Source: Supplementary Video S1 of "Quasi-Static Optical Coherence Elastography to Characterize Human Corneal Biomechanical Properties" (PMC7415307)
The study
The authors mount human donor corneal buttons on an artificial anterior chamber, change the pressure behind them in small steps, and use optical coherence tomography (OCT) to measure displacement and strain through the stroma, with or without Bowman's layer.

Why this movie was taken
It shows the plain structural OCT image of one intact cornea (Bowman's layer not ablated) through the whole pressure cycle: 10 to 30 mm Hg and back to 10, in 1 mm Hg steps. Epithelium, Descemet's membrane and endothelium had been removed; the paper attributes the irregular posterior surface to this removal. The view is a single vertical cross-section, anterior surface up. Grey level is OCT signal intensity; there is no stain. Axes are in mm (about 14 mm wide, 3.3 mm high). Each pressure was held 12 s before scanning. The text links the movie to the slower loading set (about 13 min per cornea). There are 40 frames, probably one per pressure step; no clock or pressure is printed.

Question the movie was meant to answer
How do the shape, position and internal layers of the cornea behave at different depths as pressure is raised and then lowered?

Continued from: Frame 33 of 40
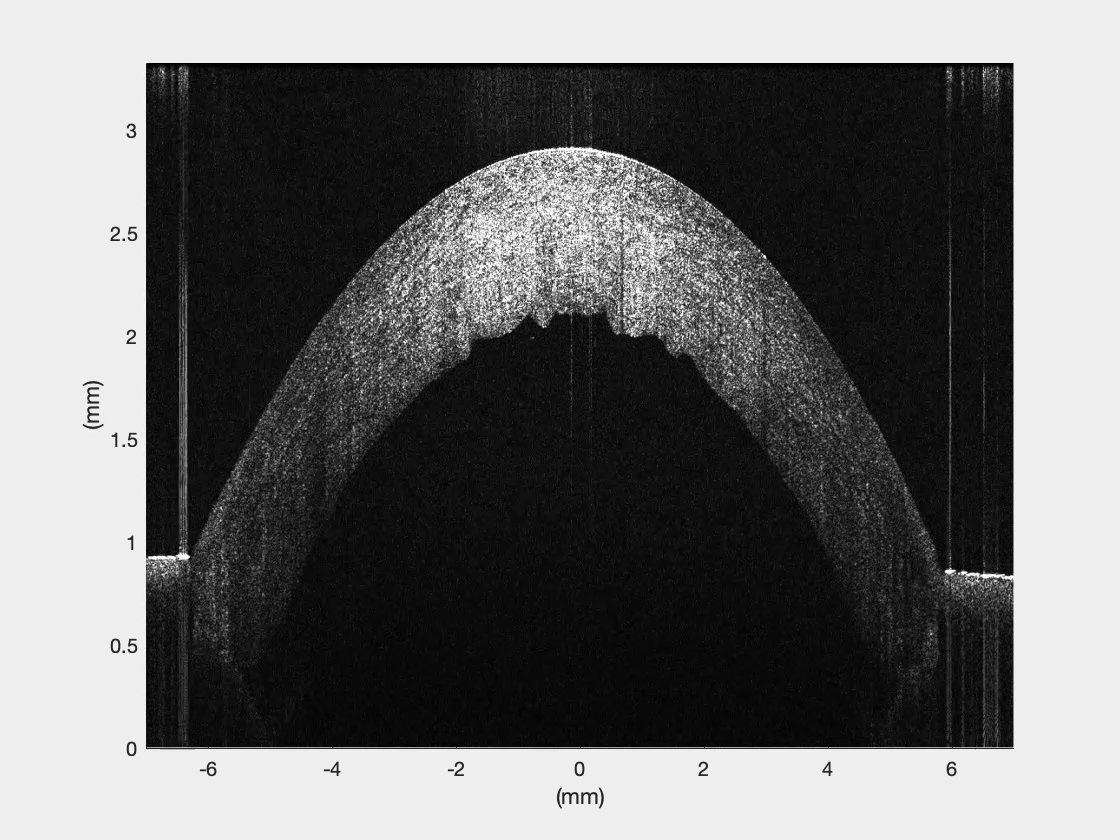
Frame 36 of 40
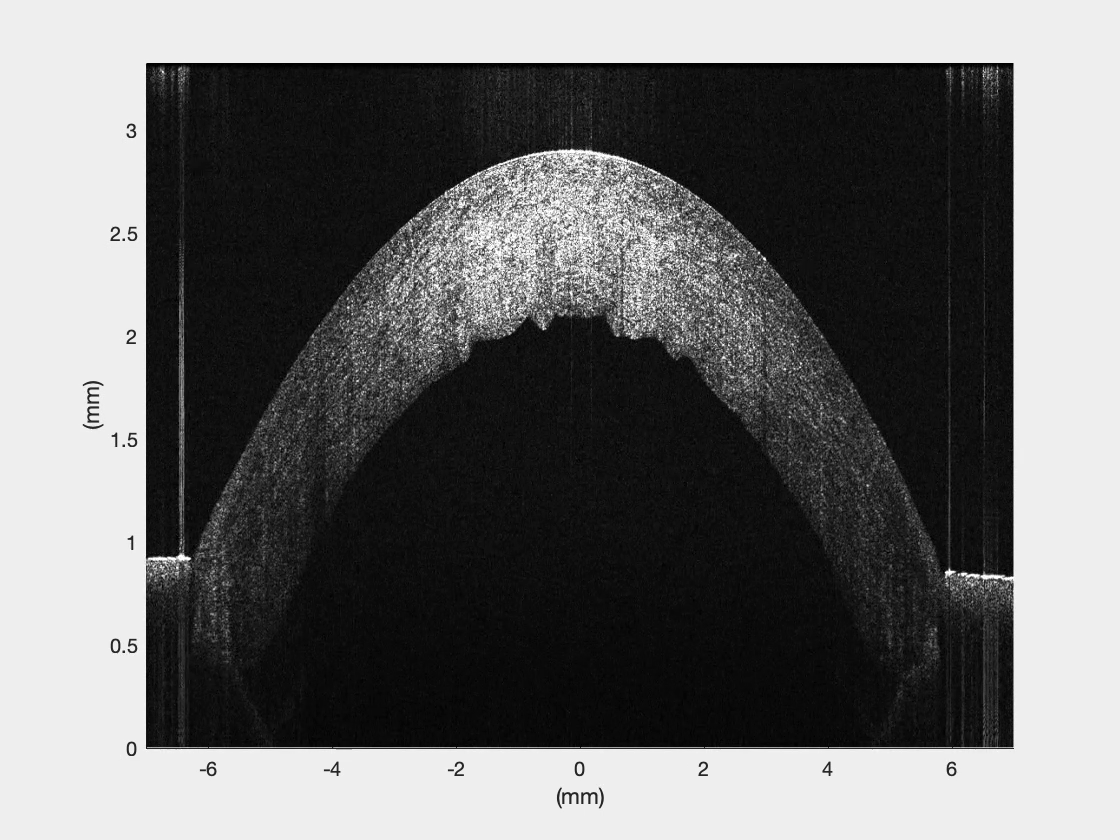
The cornea is recoiling a little faster as the load falls, probably to about 15 mm Hg. The anterior apex sinks by about 11 µm over three steps, but about 5 µm of that is the whole mount dropping, so the true recoil is about 6 µm. That is 2 µm per step, against 1.7 over the previous four and about 1 just after the peak. The gradual quickening fits collagen lamellae going slack and the shell becoming more compliant at low pressure. Delayed recovery from the higher load could add to it.

The posterior notches keep their outline and sink by a similar amount, so total thickness stays about 17 µm below its start with no re-thickening. Mid-depth stroma again sinks less than either face, and the anterior half loses about 3 µm more while the posterior half gains about as much. Water moving toward the posterior stroma or slow creep of the matrix would fit this, whereas elastic rebound would run the other way.

No lamellae separate, and the mid-stromal gap remains hard to tell from speckle.

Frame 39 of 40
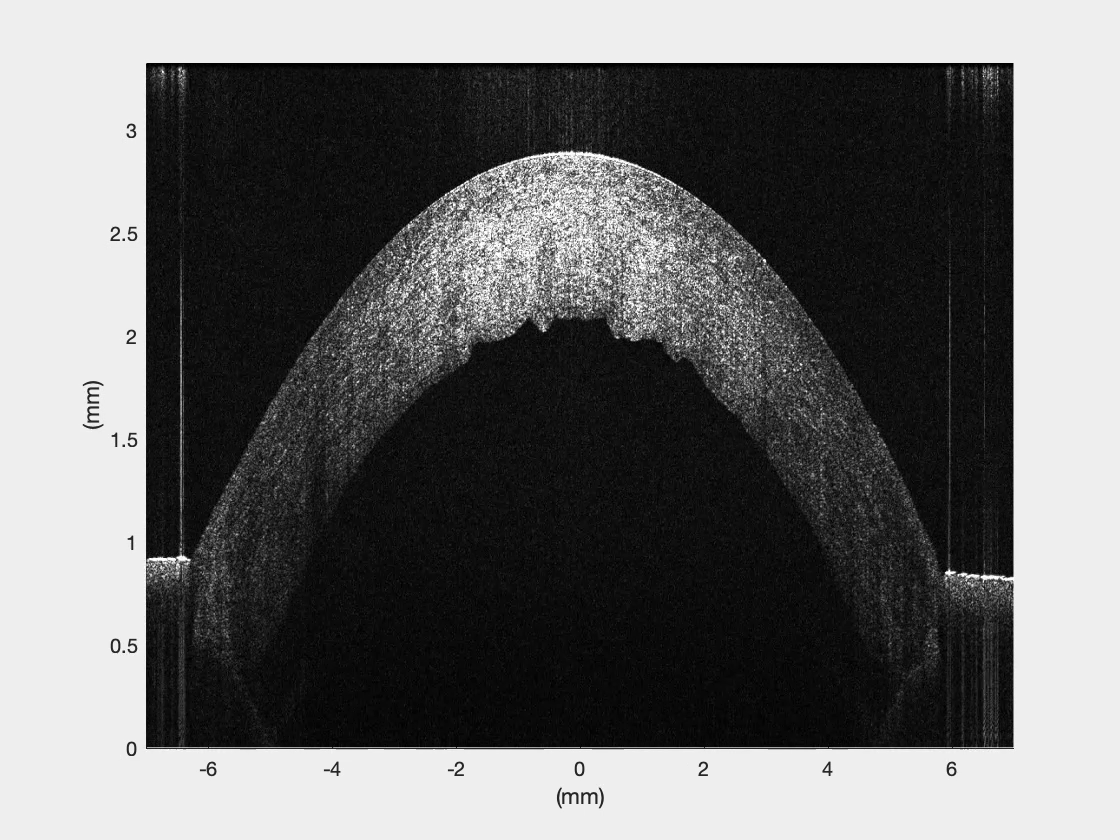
The cornea is shedding its bulge more clearly now that the load is low, probably about 11 to 12 mm Hg. The anterior apex sinks by about 10 µm over three steps while the rim drops about 2 µm, so some 7 µm is the stroma's own recoil. At 2.4 µm per step this is the fastest recoil so far, which strengthens the idea that lamellae lose tension here and the shell becomes more compliant, as it seemed during the first loading steps.

The posterior notches descend with the apex by the same amount and keep their outlines, leaving no re-thickening. Inside, the anterior half still thins and the posterior half still thickens, by about 2 to 3 µm each.

Relative to the rim, the apex is still about 11 µm further forward than at the matching pressure early in loading, around frame 3. Mount drift is largely removed by that comparison, so a residual bulge is likely. Creep is the simplest cause; in stretched human cornea, straightening of fibril crimp is viscous and builds up over cycles (PMC8982519). Whether it would recover with time is not shown. No lamellae separate.

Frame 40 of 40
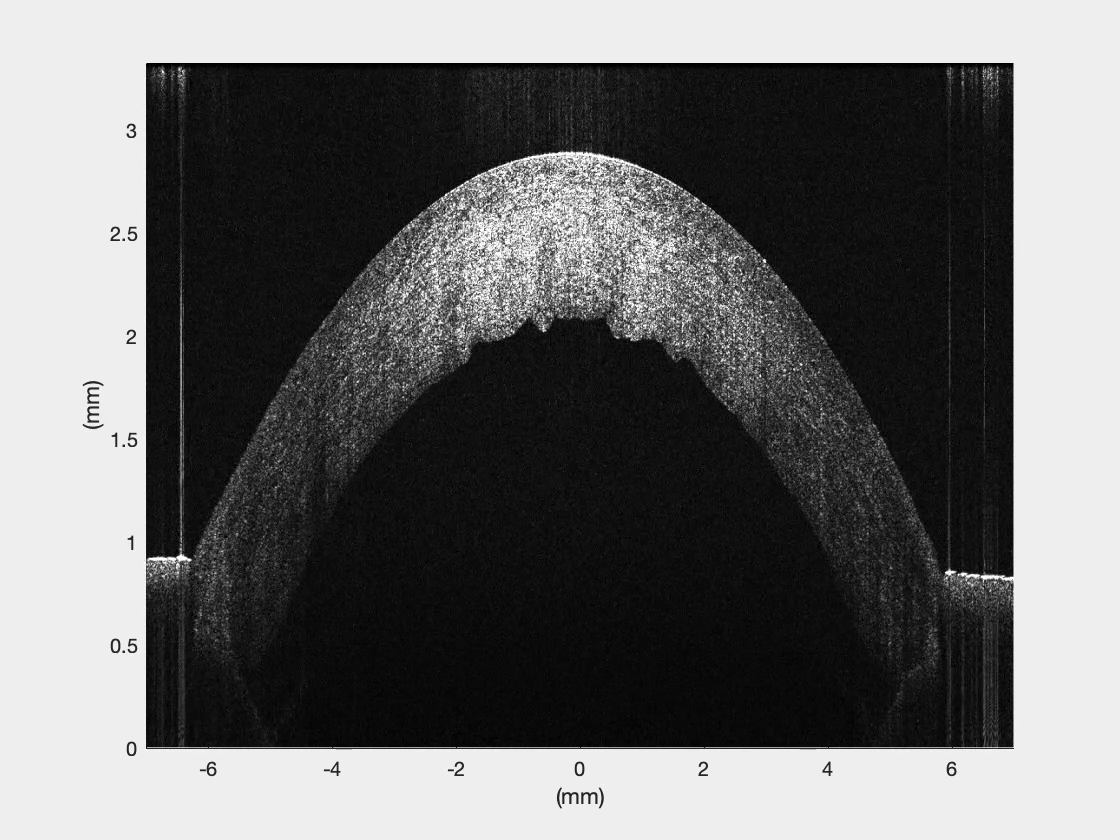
The cornea ends the cycle still slowly recoiling, with pressure probably at or within 1 mm Hg of the 10 mm Hg start. The apex moves only about 1 µm in this last step, but the rim rises by about 1.5 µm, so the dome sinks about 2.5 µm relative to it, the pace of the preceding steps. Nothing shows that the lamellae have stopped relaxing.

Across the whole cycle the stroma has behaved as one cohesive sheet. Relative to the rim it bulged by about 49 µm, sank back by about two thirds and kept its posterior landmarks without tearing or visible delamination. The larger movement per step at low load fits collagen that stiffens as it tightens.

The depths did not behave alike. The central stroma ends about 18 µm thinner, its anterior half about 52 µm thinner and its posterior half about 35 µm thicker than at the start, and neither half reversed when pressure fell. Water movement and creep are the likely causes but are not reported by the image. These slow changes mask the elastic stiffness of each depth, so any effect of interweaving lamellae or Bowman's layer needs a comparison with ablated corneas.

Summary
The cornea works as a clamped, pressurised shell: stacked collagen lamellae carry tension along the surface, while the hydrated matrix between them resists squeezing through the thickness. If frames are evenly spaced over about 13 minutes, each is about 20 s apart. During loading (frames 1 to 21, probably 10 to 30 mm Hg), the anterior apex bulged forward by about 42 µm, or 49 µm relative to the rim. The pace fell from about 3.5 to 2 µm per step, so the shell probably stiffened modestly as its lamellae tightened. Recoil began right after frame 21 (about 7 min), at about 1 µm per step, and quickened to about 2.5 µm per step by frame 40.

The central posterior face advanced more than the apex, about 57 µm, and recovered less. The central stroma thinned by about 16 µm (2%) during loading and did not re-thicken. Mid-depth stroma moved furthest forward, about 74 µm at the peak: the anterior half thinned and the posterior half thickened, and both trends continued through unloading. No lamellae visibly split.

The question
Largely answered for motion, not for stiffness. The anterior surface bulges and partly returns: at frame 40 the apex is 9 µm forward of its start, or about 16 µm relative to the rim. At matched pressure near 19 mm Hg (frames 10 and 32) the apex sits about 6 µm, and the central posterior face about 17 µm, further forward on unloading, both relative to the rim. Mount motion of up to 10 µm hid much of this in the raw position. The internal layers stay cohesive but strain differently with depth. The anterior half is 32 µm thinner at the peak and 52 µm thinner at the end; the posterior half is 16 and then 35 µm thicker. Because neither reversed with pressure, much of this follows time. Elastic stiffness at each depth, and any role of Bowman's layer, are not answered.

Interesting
First, anterior thinning with posterior thickening continued as load was removed. Ex vivo pig corneas showed the same pattern, with posterior swelling against the chamber fluid or creep proposed (PMC7004960). Here water may also have left the bare anterior surface. Confidence is high for the pattern in this cornea, low for its cause; hydration could also slightly alter apparent depth through refractive index. A constant-pressure control, humidified air in front and fluids of different osmolarity behind would separate these.

Second, the apex did not retrace its loading path and ended with a residual bulge. Donor eyes in other work also showed hysteresis and residual thinning (PMC4232387). Confidence is moderate for lag or creep, because time and pressure are linked. A long final hold at 10 mm Hg would show whether it recovers. A mid-stromal streak and dark gap persisted through the turnaround and faded into speckle only around frames 33 to 36, so no closure at peak load is shown.

Third, the central stroma measures about 0.83 mm, well above a living cornea, so it was probably swollen, which could make it easier to compress. Confidence is moderate, because the axis may not be corrected for refractive index. Calibrating thickness, then repeating the cycle after deswelling to normal thickness in dextran, would test it.

